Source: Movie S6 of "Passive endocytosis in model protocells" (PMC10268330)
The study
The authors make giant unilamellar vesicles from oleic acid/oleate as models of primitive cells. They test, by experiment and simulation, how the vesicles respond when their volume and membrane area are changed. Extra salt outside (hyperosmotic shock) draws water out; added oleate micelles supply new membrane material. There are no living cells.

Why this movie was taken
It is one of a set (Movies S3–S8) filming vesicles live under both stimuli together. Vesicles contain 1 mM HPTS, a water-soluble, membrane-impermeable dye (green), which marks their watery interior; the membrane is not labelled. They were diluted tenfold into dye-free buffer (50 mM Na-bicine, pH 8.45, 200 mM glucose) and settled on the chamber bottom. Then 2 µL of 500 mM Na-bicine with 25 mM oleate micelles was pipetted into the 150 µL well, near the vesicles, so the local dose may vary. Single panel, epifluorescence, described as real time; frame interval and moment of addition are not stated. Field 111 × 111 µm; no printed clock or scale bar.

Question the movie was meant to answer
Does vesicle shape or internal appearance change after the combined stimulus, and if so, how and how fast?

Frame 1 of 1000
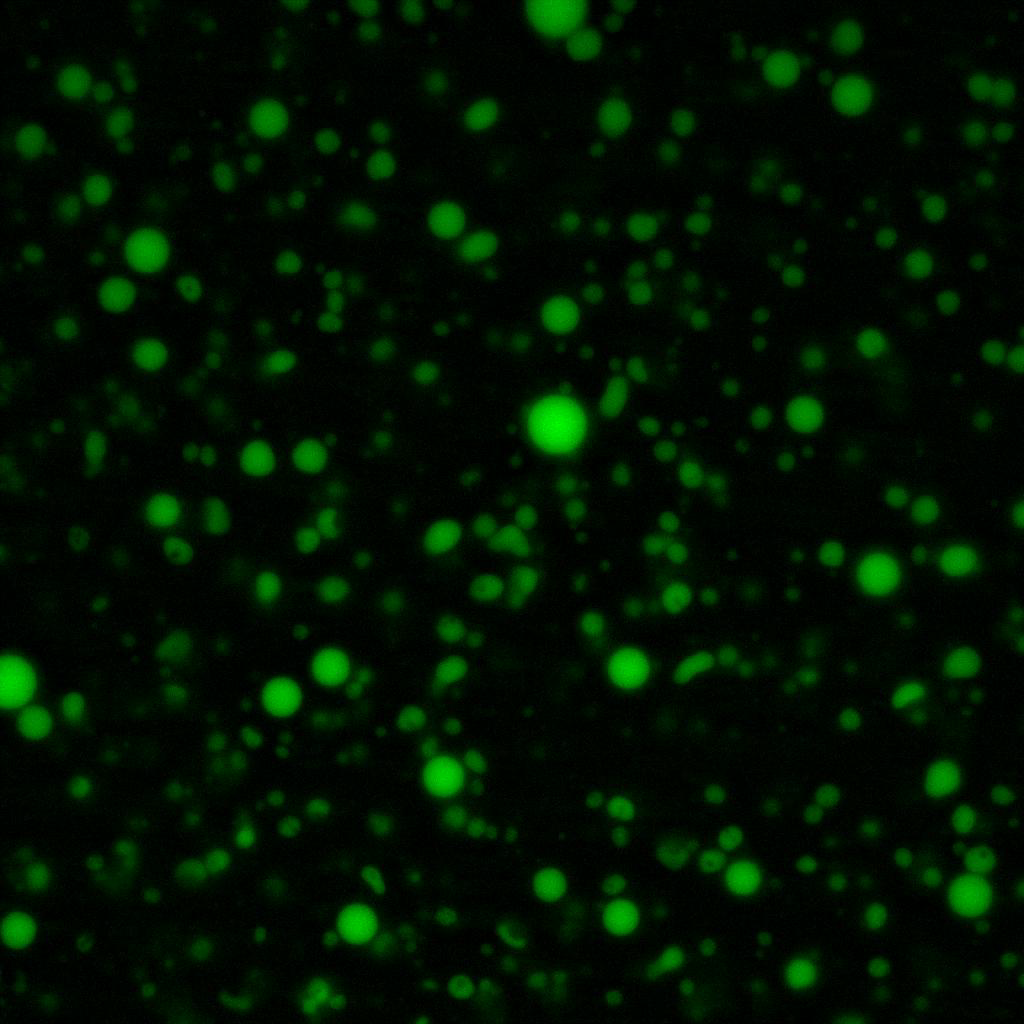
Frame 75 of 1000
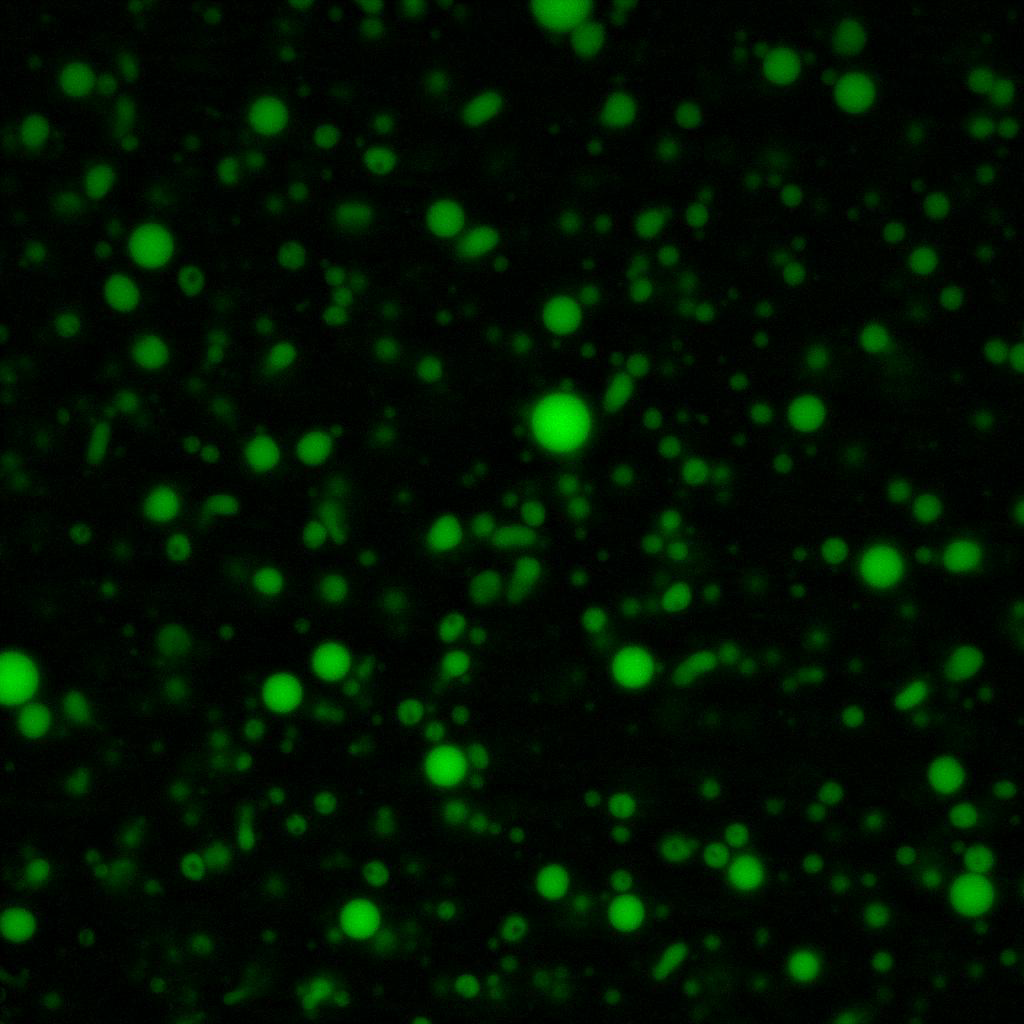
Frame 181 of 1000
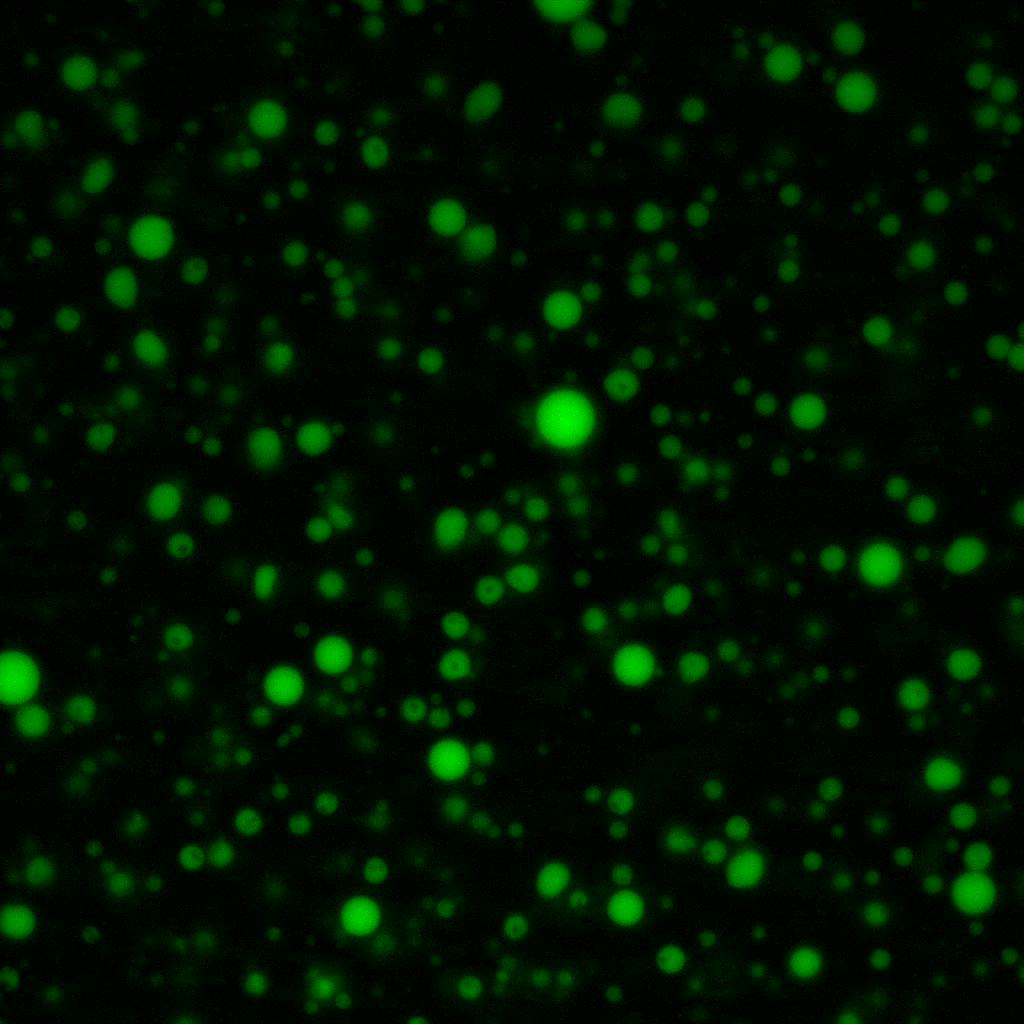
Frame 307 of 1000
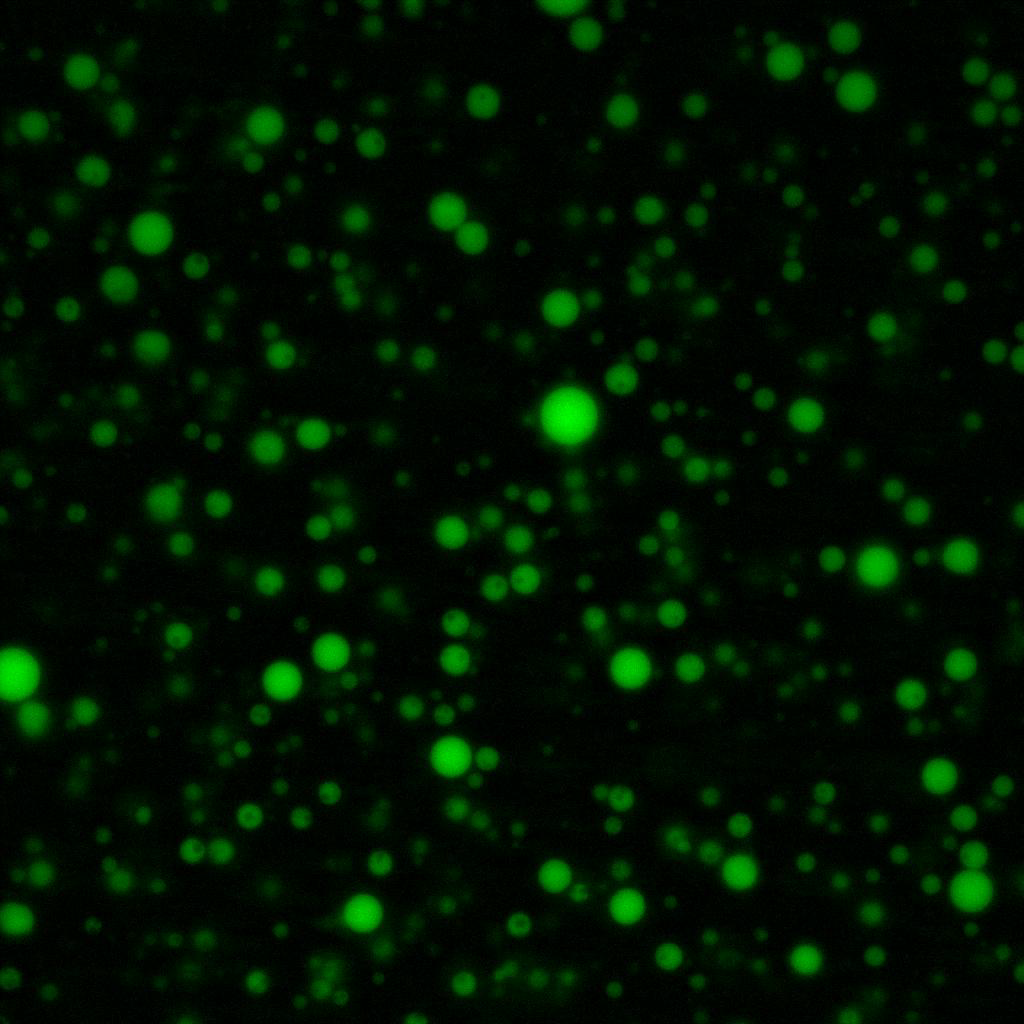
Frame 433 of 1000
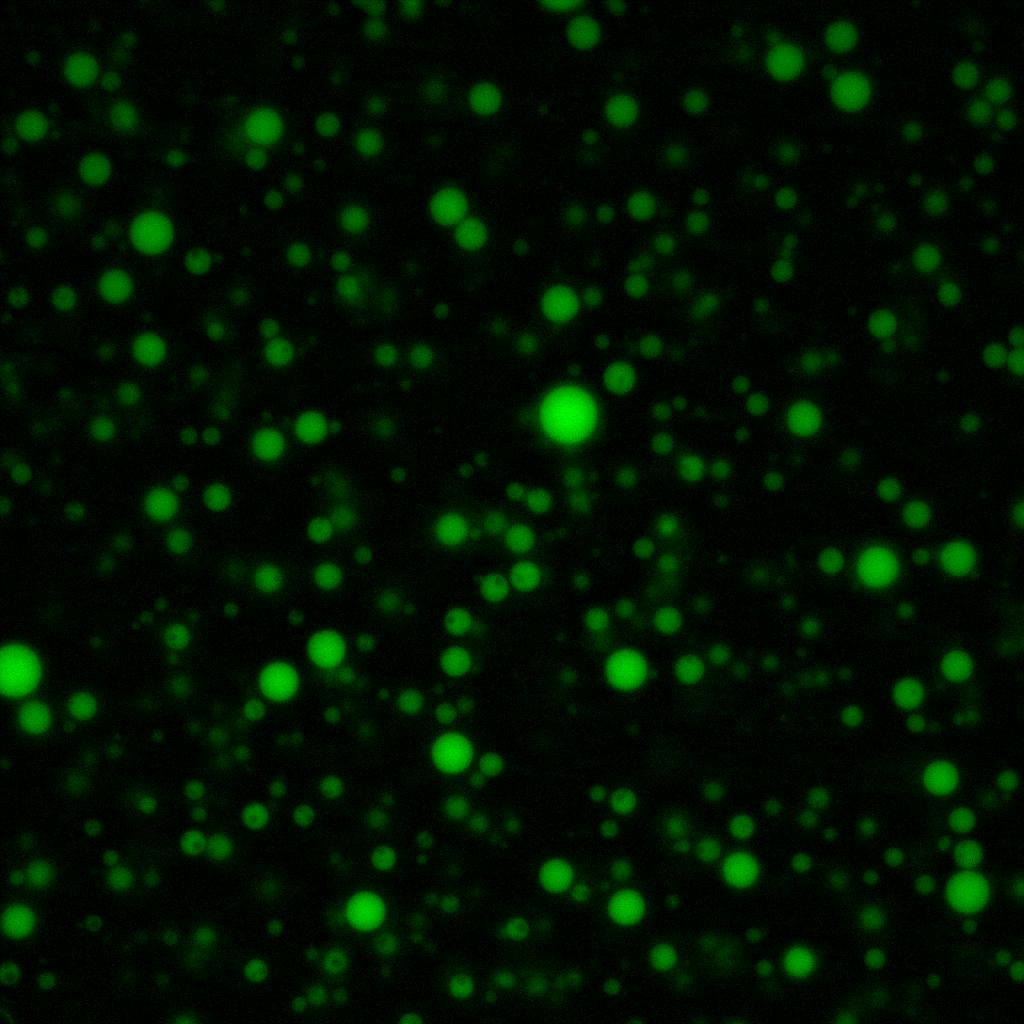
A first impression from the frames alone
Similar-sized neighbours contract one after another, each quickly after a long flattened stage. Seen: two neighbouring sacs in the central cluster and the sacs just above and below them are bars, crescents or ovals for about the first 75 frames. One is ring-like by about frame 86. Its neighbour is still oval at 86, a broad dim disc at 115 and compact by 143. The lower column sac contracts between about 115 and 143-172. Each contraction takes tens of frames or less, while the flattened stage before it lasts longer. Inference: sacs a few micrometres apart should receive nearly the same salt and micelle dose, so staggered, rapid contraction fits crossing of a shape instability (disc to cup) at a threshold of reduced volume set by each sac's own starting state. Sampled frames cannot show whether the step is truly abrupt.

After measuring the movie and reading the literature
Flattened protocell sacs fold quickly, at staggered times
After salt and soap-like micelles are added, most of the dozen oil-membraned sacs measured stayed stretched or flattened for longer than they took to fold inward, and each folded at its own moment, larger sacs tending to fold later.

What could not be tested comes first: reduced volume, local dose and frame interval are unknown, waiting time was not compared with starting shape, and closing speed was measured in one movie only. What follows is description plus inference about cause.

Fatty-acid sacs given salt and micelles must lose volume and gain membrane, so they leave the sphere. The first reader saw neighbours stay flattened and then contract one after another. That is there. In the central pair one sac is a disc until about frame 81 and pitted by 83-87; its neighbour, under 4 um away, goes from club to broad disc, is pitted at 117-121 and compact by 123-125. The lower column sac follows at about 140. Brightness rises as the outline shrinks and a pit persists, which reads as folding and not turning. Global brightness is stable and no frames repeat.

Closing was shorter than the disc stage in 10 of 11 hand-picked sacs, but at least two-fold shorter in only 7, with medians of 21 and 39 frames; the whole non-spherical stage lasted at least about 102 frames. Two sacs closed slowly, and by major axis the step is slower, at 48 frames. The 'flattened stage' is really two, prolate and then disc. An abrupt instability is compatible and not shown.

In 12 sacs, larger ones closed later and those lower in the field earlier (rho about +0.6 and -0.6), partly confounded. Elongation passes from smaller to larger sacs in S8 and S4 and, by eye, in S7, but pooled S6 and S8 time-centroids do not show it. Slower relaxation at larger radius is established modelling. The reader's own refutation, times following position, is thus partly met. Of four size-matched neighbour pairs, two run against the field trend, so something else contributes; starting shape is one candidate.

The source paper states the sequence and its rapidity; its S1 legend gives about 1 s of delay and about 2 s of change, and Fig. 5 shows a threshold in growth rate and osmolarity. It does not, in what I read, time single sacs. Disc-to-cup discontinuity is known from polymersomes and theory, and the shape sequence from decanoate vesicles.

Verdict: a real, ordinary expression of the paper's own pathway. The small addition is that, in about a dozen sacs, timing tracks size and place.

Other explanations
1. Each sac's own starting shape or state sets the moment (the first reader's idea). For: 4 of 4 size-matched neighbour pairs still close at different times, 2 against the y trend; the central pair is about 35 frames apart and began with different shapes. Against: size and position fit about 70% of rank variance in 19 hand-picked sacs; waiting time against initial aspect ratio was not tested. About 20% as main cause.
2. Pure dose front. For: y dependence. Against: size effect, 2 of 4 matched pairs against the y trend; drop position unknown. About 15% alone.
3. Tumbling, an edge-on disc turning. Against: brightness rises as area falls and a pit persists. Possible for bars judged by major axis only. About 5%.
4. Focus, bleaching or splicing: not seen globally; sac-by-sac focus change not excluded. Below 3% for the main effect.
5. Lysis or dye loss: sacs stay bright and compact. Below 3%.
Numbers are judgements, not computed.

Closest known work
Nearest: PMC10268330 (the source, opened): same system, sequence and rapid folding; left as new is only the per-sac timing, its stagger and its relation to size and place in S6. PMC5007325 (opened, passages): polymersome discs fold to stomatocytes, discontinuous, discs unstable below reduced volume about 0.52; differs in polymer membrane, days-long ensemble, no neighbour timing. PMC6976812 (opened, passages): model of osmotic upshift, larger radius is slower and size spread stretches kinetics; no shape change or imaging. PMC9224789 (opened, passages): review reporting prolate-oblate-stomatocyte-sphere in decanoate vesicles after NaOH injection; different stimulus, no stagger in the passages read. PMC10859933 (opened, passages): osmotic cycling of phospholipid vesicles, different end-shapes, no stagger in the passages read.

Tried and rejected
First segmentation timed out; repeated at every fourth movie frame. Automatic rounding times were contaminated by touching sacs, so only montage-checked sacs were used. Major-axis length mixes prolate shortening with folding (it puts the right central sac at 102 against 121 by area/brightness and about 121 by eye), so area/brightness replaced it. Sac 138 failed both fits and was timed by eye. Pooled elongated fraction found a size wave in S8 but not in S6 quarters, and S8 centroids were not monotone. An earlier version of this report misread the S8 large-sac peak as frame 480; the table in a check steps by 40 frames, so it is about 240. Not run: waiting time against initial aspect ratio, single-sac focus check, per-sac closing speed in other movies; no calls remain.

